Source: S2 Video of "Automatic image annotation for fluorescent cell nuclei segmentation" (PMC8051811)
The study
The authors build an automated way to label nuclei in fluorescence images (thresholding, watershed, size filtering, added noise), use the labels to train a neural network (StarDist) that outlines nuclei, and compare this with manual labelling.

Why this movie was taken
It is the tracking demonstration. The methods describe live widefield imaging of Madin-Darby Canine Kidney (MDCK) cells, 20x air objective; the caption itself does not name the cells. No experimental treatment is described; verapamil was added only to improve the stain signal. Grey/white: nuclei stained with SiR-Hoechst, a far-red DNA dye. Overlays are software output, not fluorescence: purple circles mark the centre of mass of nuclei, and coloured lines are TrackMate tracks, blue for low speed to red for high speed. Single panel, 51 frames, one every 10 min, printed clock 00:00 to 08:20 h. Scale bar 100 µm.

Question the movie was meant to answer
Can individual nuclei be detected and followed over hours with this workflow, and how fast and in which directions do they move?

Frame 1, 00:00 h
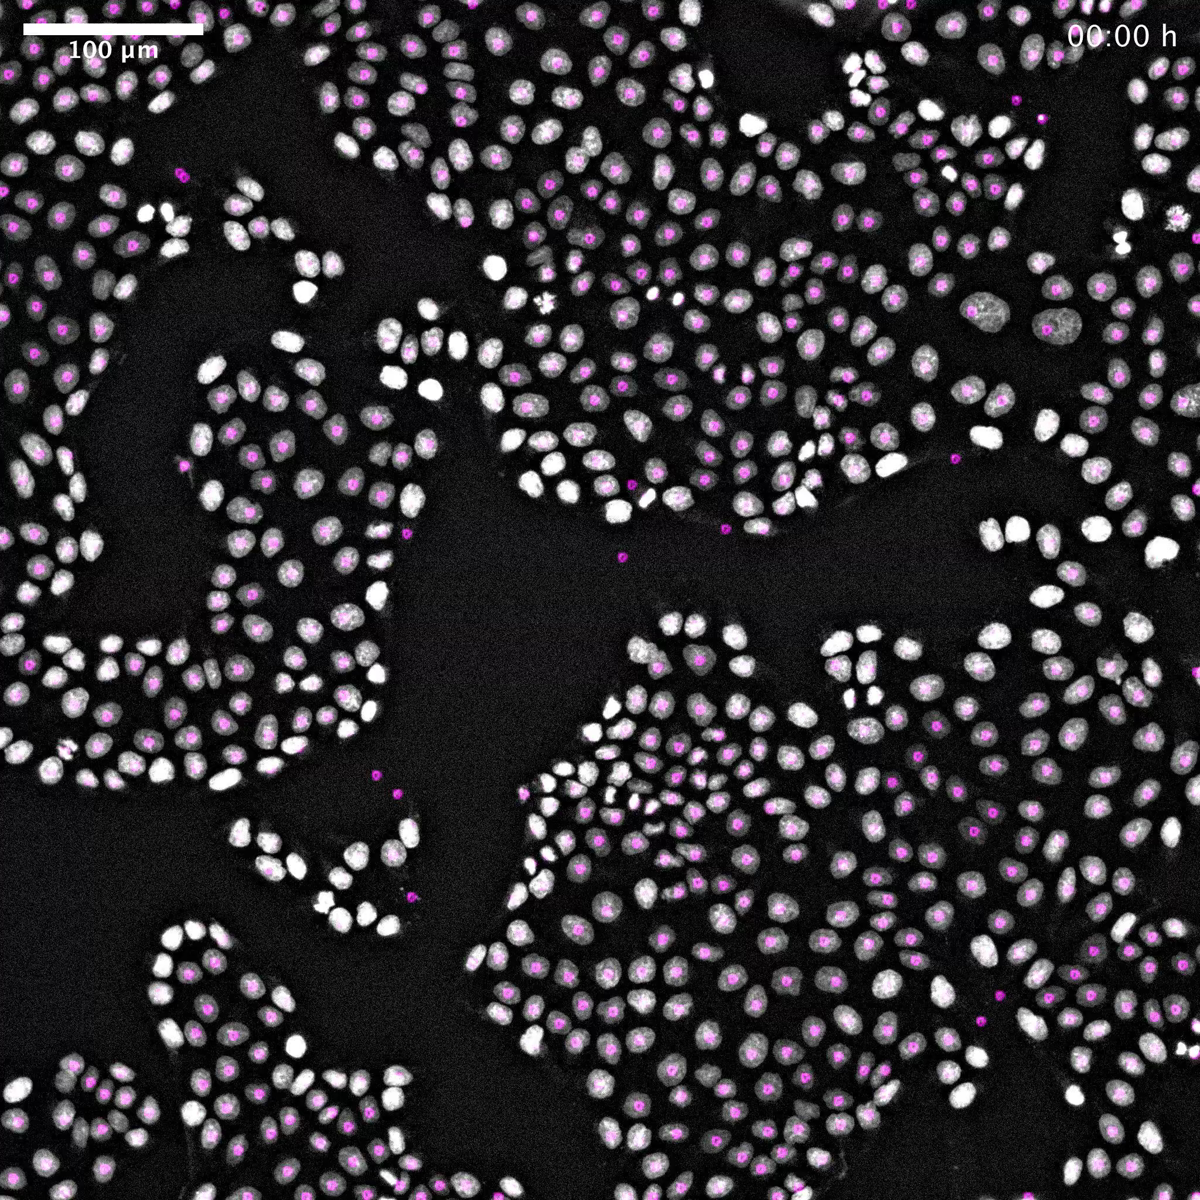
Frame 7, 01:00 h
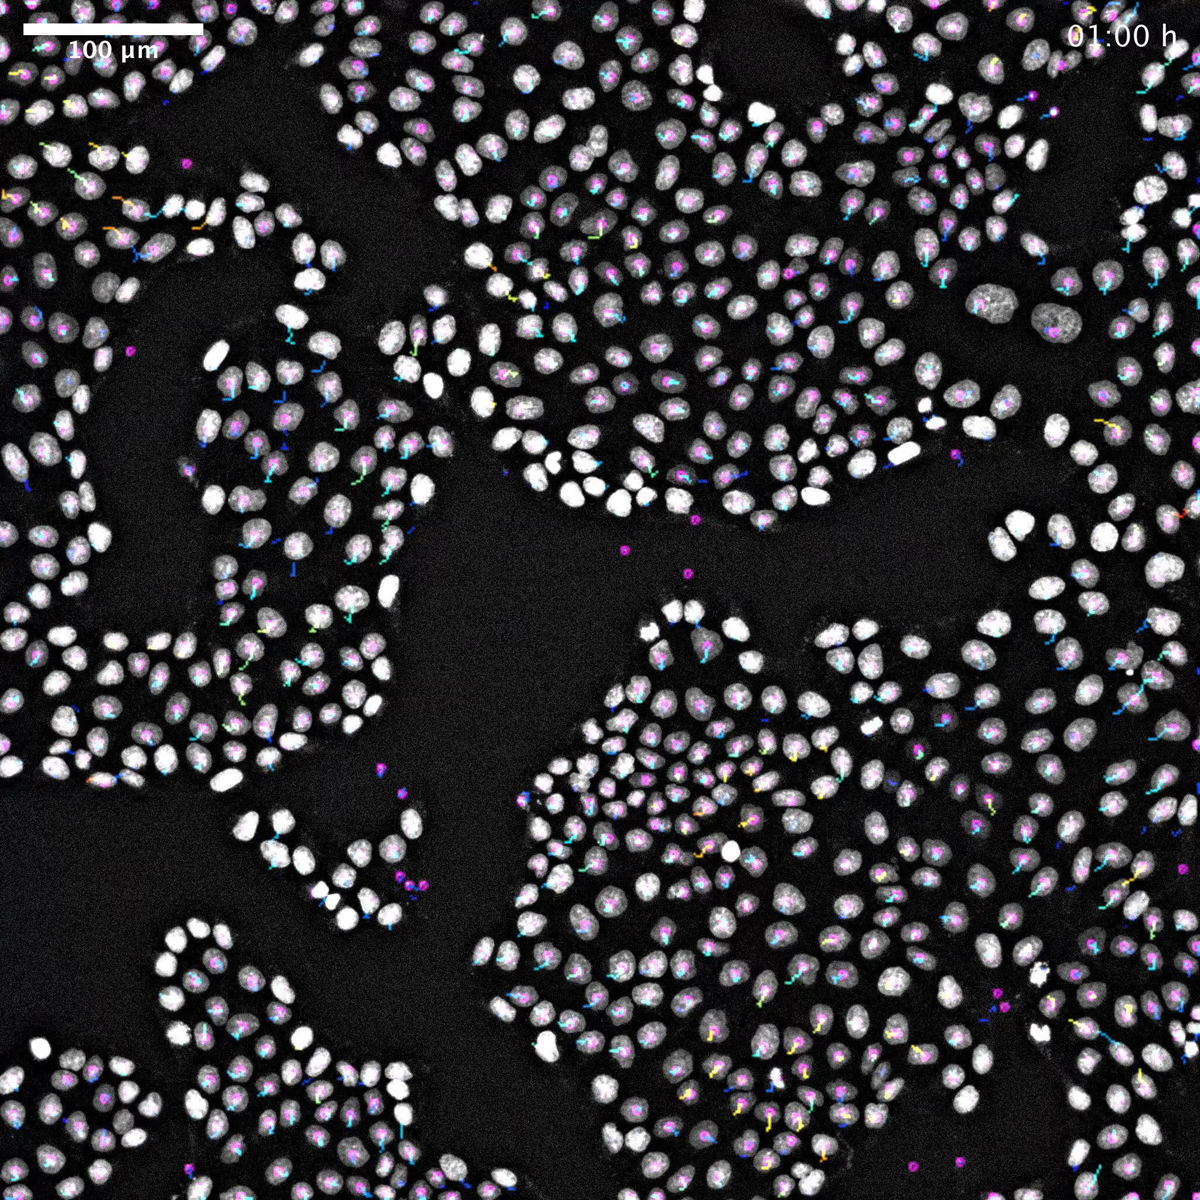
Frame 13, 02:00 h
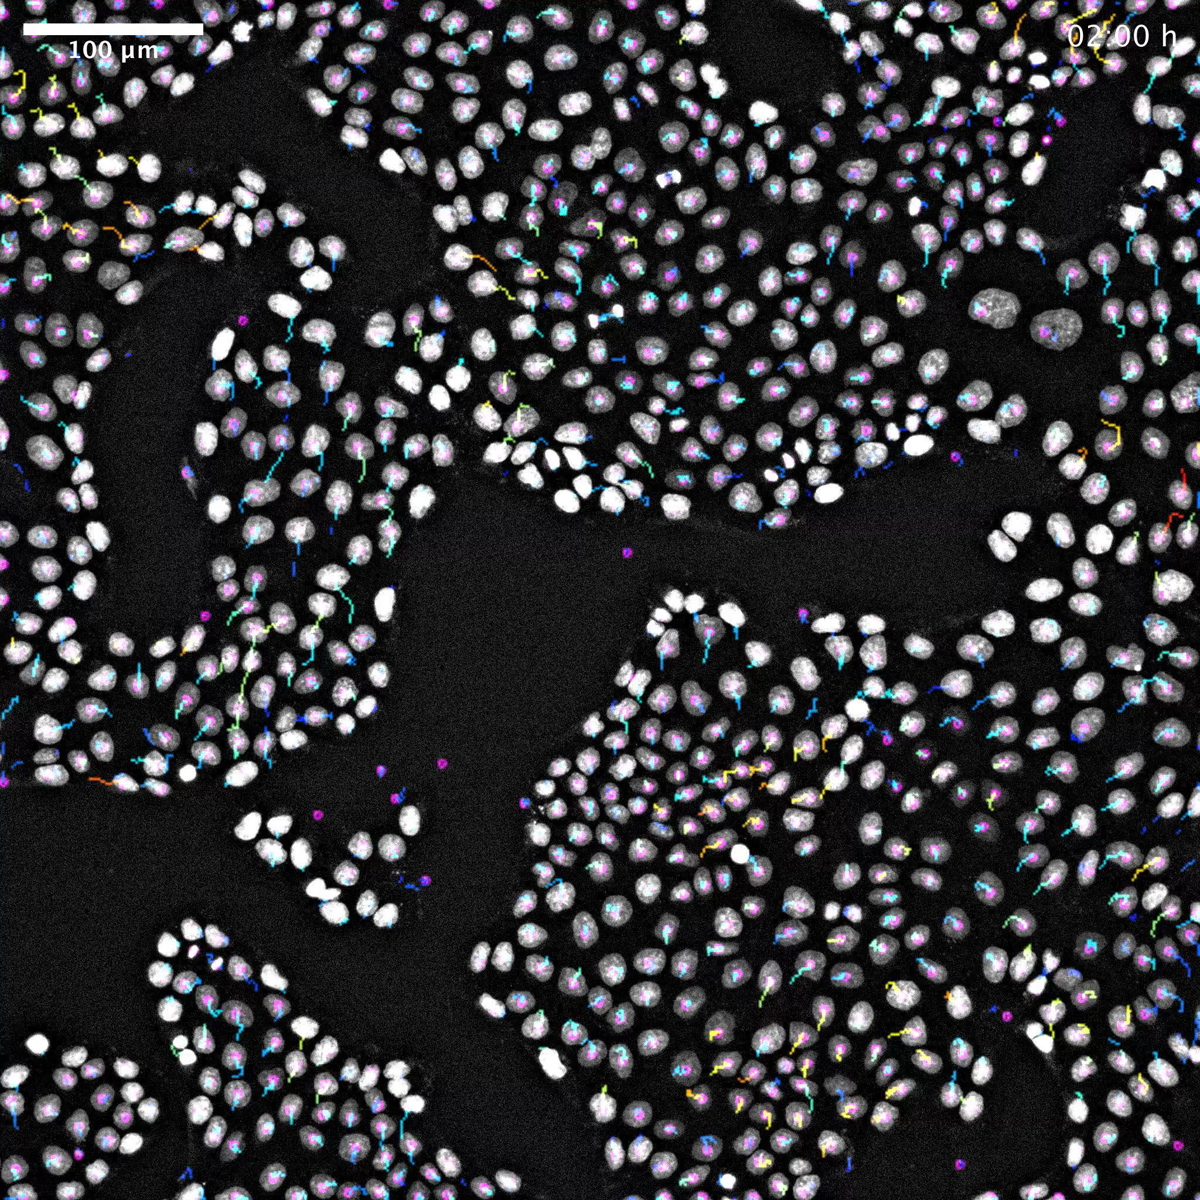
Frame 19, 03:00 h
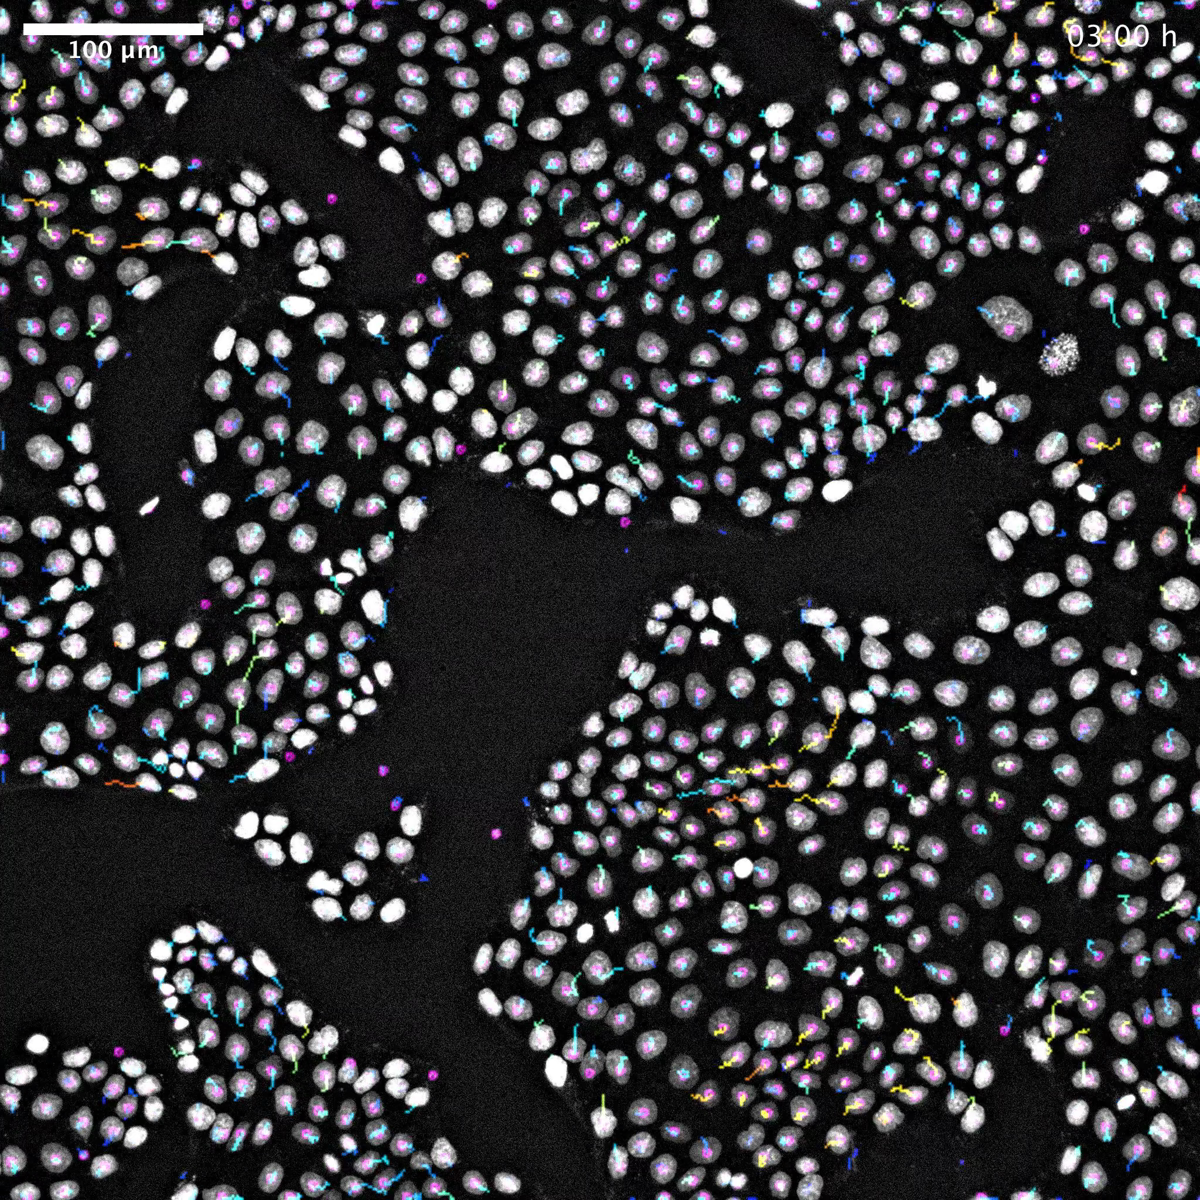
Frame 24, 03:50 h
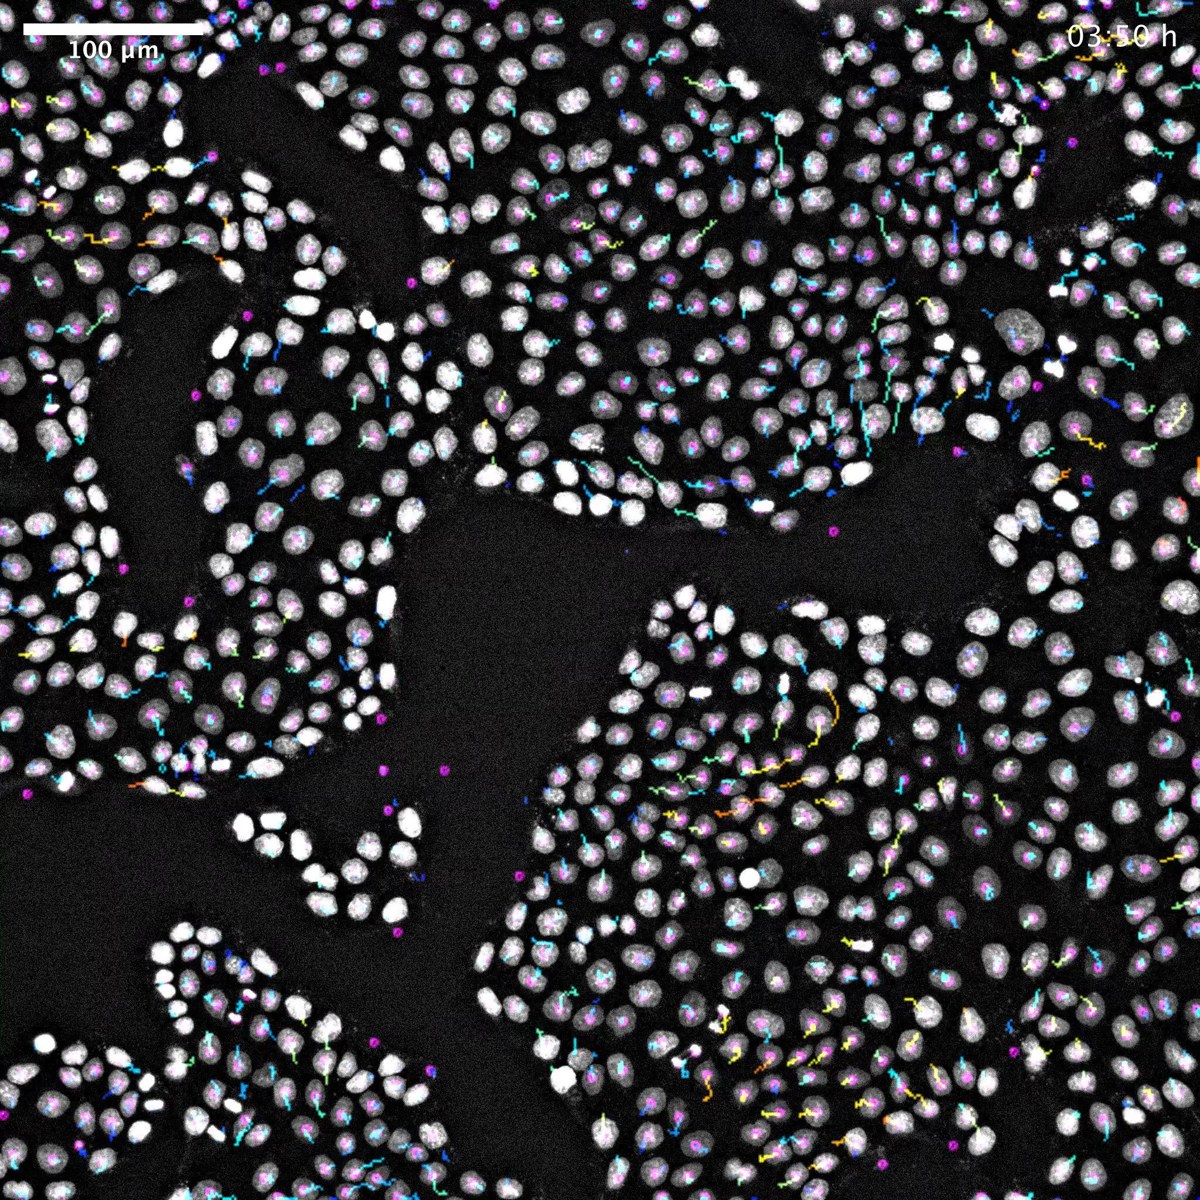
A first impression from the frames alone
Neighbouring giants may be sister polyploid cells that propagate their large genomes. Frames show: two similarly enlarged nuclei lie side by side from the start, enter mitosis more than three hours apart, and each produces two separate, still enlarged nuclei. Established knowledge: nuclei sharing one cytoplasm usually enter mitosis nearly together. Inference: the asynchrony favours two separate cells, perhaps sisters from an earlier polyploid division. If so, this would be a small polyploid clone dividing in a bipolar way rather than a one-off accident. Kinship and cytokinesis are not visible.

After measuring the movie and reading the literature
Two giant-nucleus neighbours each divide in two
Two side-by-side kidney cells with nuclei about two and a half times the usual area divided 3 h 20 min apart, each into two lasting daughter nuclei with about twice the DNA stain of ordinary daughters, so they look like two separate genome-doubled cells, though whether they are sisters cannot be known.

What cannot be tested comes first: there is no earlier footage for kinship, no membrane label for cytokinesis, no chromosome count, and no second division before the recordings end.

Two neighbouring MDCK nuclei stand out from the first frame. They cover 453 and 461 µm2 where the median is about 175, and no other single nucleus then exceeds 300. The right one forms one plate and separates at frames 23-24. The left one keeps an interphase texture beside it and does the same at frame 44, 3 h 20 min later. So 2 of 2 giants divided with two poles.

Are they genome-doubled or merely flat? I compared their products with other daughters of the same age in the same field. At 15 frames after anaphase the four products measured 234-274 µm2 with stain sums of 27-31. Controls, 44 nuclei from 28 other divisions, had medians of 139 µm2 and 13.9; only one reached the giant range, an unresolved pair. That favours doubled DNA in 4 of 4 daughters. The exact factor is soft: the three nearest hand-followed daughters had only 8.4-9.6, giving about threefold, and one other division had a near-giant daughter.

The second movie is the same field run to 15 h. It rules out early fusion or death: all four products are separate nuclei at the end, and none divides again.

Two cells rather than one binucleate cell is supported by the asynchrony and by four separated nuclei. Sisterhood is not: 68% of random dividing pairs are also within 20 frames. Adjacency is suggestive, since only 6 of 748 other objects lie that near, but it is one post hoc pair. The paper's S2 File, another field, also shows groups of large nuclei. That fits clones or a local cause equally.

One further large nucleus is a caution. It made a bipolar anaphase at frame 62, but its two masses came back together as one lobed pair. This looks like failed cytokinesis (inference). The left giant also has off-plate chromatin and a bridge, and SiR-Hoechst itself can cause bridges that obstruct cytokinesis (PMC10509460).

The source text does not discuss giants, though they are visible in its movies and S2 File, and its outlines cut these two in half. Bipolar division of tetraploid cells is documented in other cells (PMC3208627, PMC7250578). What is left as new is one adjacent pair in MDCK, with ploidy inferred and kinship untested.

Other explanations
1) One binucleate giant cell with two nuclei dividing out of step: about 10%. For: the haze around the pair in F1-12 looks continuous; but borders of normal cells are not visible by that method either, so it is uninformative. Against: 3 h 20 min asynchrony, two separate bipolar spindles, four separate products.
2) Not sisters: unrelated large cells placed together by chance or by a local cause such as stretch or density; about 50% of the kinship question. For: other large nuclei in this field, (1160,551), about 300-400 µm2 by F40, never seen dividing, and (1170,422), about 390-420 µm2, which does; groups of large nuclei in S2 File.
3) Flattened cells of ordinary ploidy: about 10%. For: large, flat-looking nuclei in an open patch, and stain sums that vary with position. Against: stain as well as area stays high in 4 of 4 daughters.
4) Segmentation artefact: below 2%. The authors' outline cuts each giant in two, but the raw nucleus is single.
5) Dye effect (SiR-Hoechst G2 arrest and anaphase bridges, PMC5962532, PMC10509460): may explain L's bridge; dye dose and staining time are not given in the passages read. It cannot by itself explain giants present at frame 1 unless staining began long before. Untested.

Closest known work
Nearest opened: PMC3208627 (passages): live imaging of bipolar mitosis in tetraploid HCT116 and p53+/+ MEF cells; 12±2% of p53+/+ tetraploid MEF metaphases were multipolar. Same: a tetraploid cell making a bipolar division into two daughters. Left as new here: only that a similar event is seen in MDCK cells with no ploidy-inducing treatment described, in two neighbouring cells; ploidy is inferred.
PMC7250578 (passages): newly formed tetraploid DLD-1 and RPE-1 p53-/- cells have about 20-30% bipolar anaphases at first, then evolve to near-tetraploid cells without extra centrosomes. Differs: induced, centrin labelled, followed over generations.
PMC10509460 (passages): SiR-DNA causes severe anaphase bridges obstructing segregation and cytokinesis, with verapamil in some lines; relevant to L's bridge.
Abstract only: PMC3248137, rare tetraploid mouse fibroblasts dividing bipolarly stay stable over many generations; PMC5962532, SiR-Hoechst DNA damage response and G2 arrest; PMC5355243, bipolar mitoses of binucleate intermediates.
No MDCK report of spontaneous paired polyploid cells found; the search covers titles and abstracts only.

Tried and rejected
Cell border from low-level haze: no border visible for any cell, uninformative. Asynchrony as evidence on kinship: 68% of random pairs are as close. S1 as an independent repeat: same field. Death of L's products, suggested by bright debris at F49-51: the products persist with steady size; a small neighbouring nucleus present at F48 is gone at F50 and is the likelier source. My first control set included the giants and merged outlines; replaced by a check. A rate of rejoining daughters: crowding and tracking slips inflate it (17-20 events collapse to one object), so no rate is claimed. First segmentation run gave no output, replaced by a check.

